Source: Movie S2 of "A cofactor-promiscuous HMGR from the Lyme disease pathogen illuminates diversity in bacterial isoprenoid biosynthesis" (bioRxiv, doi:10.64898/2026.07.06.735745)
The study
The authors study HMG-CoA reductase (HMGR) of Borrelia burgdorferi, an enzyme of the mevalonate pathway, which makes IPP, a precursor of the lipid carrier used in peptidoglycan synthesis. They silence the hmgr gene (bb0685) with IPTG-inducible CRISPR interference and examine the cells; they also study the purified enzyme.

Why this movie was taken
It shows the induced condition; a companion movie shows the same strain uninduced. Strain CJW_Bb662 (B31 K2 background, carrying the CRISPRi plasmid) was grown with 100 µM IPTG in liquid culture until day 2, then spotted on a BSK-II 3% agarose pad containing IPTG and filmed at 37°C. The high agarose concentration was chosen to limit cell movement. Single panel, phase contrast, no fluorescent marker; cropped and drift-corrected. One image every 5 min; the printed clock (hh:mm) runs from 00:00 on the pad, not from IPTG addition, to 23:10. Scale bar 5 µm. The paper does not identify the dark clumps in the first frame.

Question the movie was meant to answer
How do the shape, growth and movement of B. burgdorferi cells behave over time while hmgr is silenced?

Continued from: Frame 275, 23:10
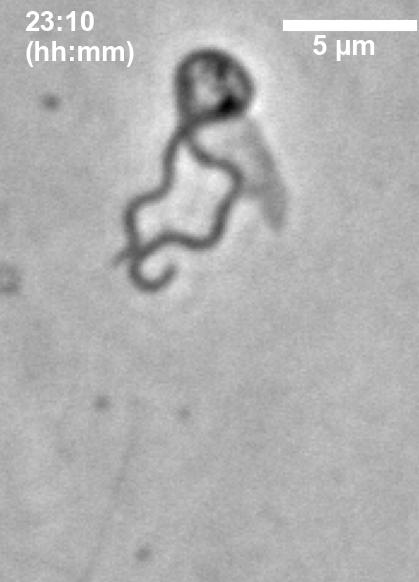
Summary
A *Borrelia burgdorferi* cell combines a flexible wall with periplasmic flagella that bend it. Wall growth needs an IPP-derived lipid carrier, so silencing hmgr should eventually limit it. This roughly 33 µm filament starts intact at 00:00. At 00:25–00:30 its midcell bend gives way: a blunt dense body appears there as both poles draw back and the pole-to-pole path drops to about 30 µm, by folding or by a division that is never shown. Until about 06:10 its arms bend, fold and hook with little travel, probably by flagellar torque against agarose; one tip still flicks at 10:45. The dense body merges with the bend by 10:50 and becomes a dome by 12:10. The dome opens into a loop by 13:05, fed by length from the partner arm, and its neck closes by 13:20. Between 14:55 and 15:00 the loop collapses into a patchy sac and both arms lose phase contrast, over a third by 15:15, which they never fully regain. A faint pocket beside the sac, visible by 15:20, lengthens in steps into a horn by 18:35, then broadens. The rest is almost still from about 16:40.

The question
The movie answers much of it for one cell. Shape: a slender filament (00:00, 02:35) acquires a midcell swelling (12:10), then a sac with a pale protrusion (15:20, 23:10), while both arms remain continuous. Growth: none is resolved; each arm stays near 14–15 µm from 03:35 to 10:50. The uninduced companion cell lengthens from about 28 to 33 µm by 02:15, divides at about 02:40 and ends as a bundle of wavy cells without such a pale sac. Movement: bending is active early with little net travel and fades to stillness, whereas the uninduced cells slide many micrometres back and forth. The contrast fits hmgr silencing, and makes a general pad or filming effect less likely, but one field per condition cannot exclude chance damage to this cell, and stillness after 15:00 may simply mean death.

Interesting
1. The pale pocket becomes pointed rather than round (18:20–23:10). It may be outer membrane held by adhesion or loose flagella; the membrane identity is moderately likely, the strut a guess. Outer-membrane dye with cryo-electron tomography, or a flagella-less strain, would test this.

2. The partner arm shortens as the loop grows (12:40–14:55), so the cell body probably coils inside a shared outer membrane. I am fairly confident that length is redistributed, less so about the membrane. Cytoplasmic and outer-membrane labels in 3D would show the path; flagella-less cells would separate motor thrust from recoil.

3. Both arms lose phase density as the loop collapses into a sac (15:00–15:20), while nearby specks keep theirs. Cytoplasm has probably drained through a breach, implying an undivided cell and probably its death. Confidence is moderate to high for the density loss, moderate for the breach. Free cytoplasmic GFP with propidium iodide would detect leakage; photobleaching one arm beforehand would test continuity, and a fluorescent wall-precursor label would test midcell wall synthesis.

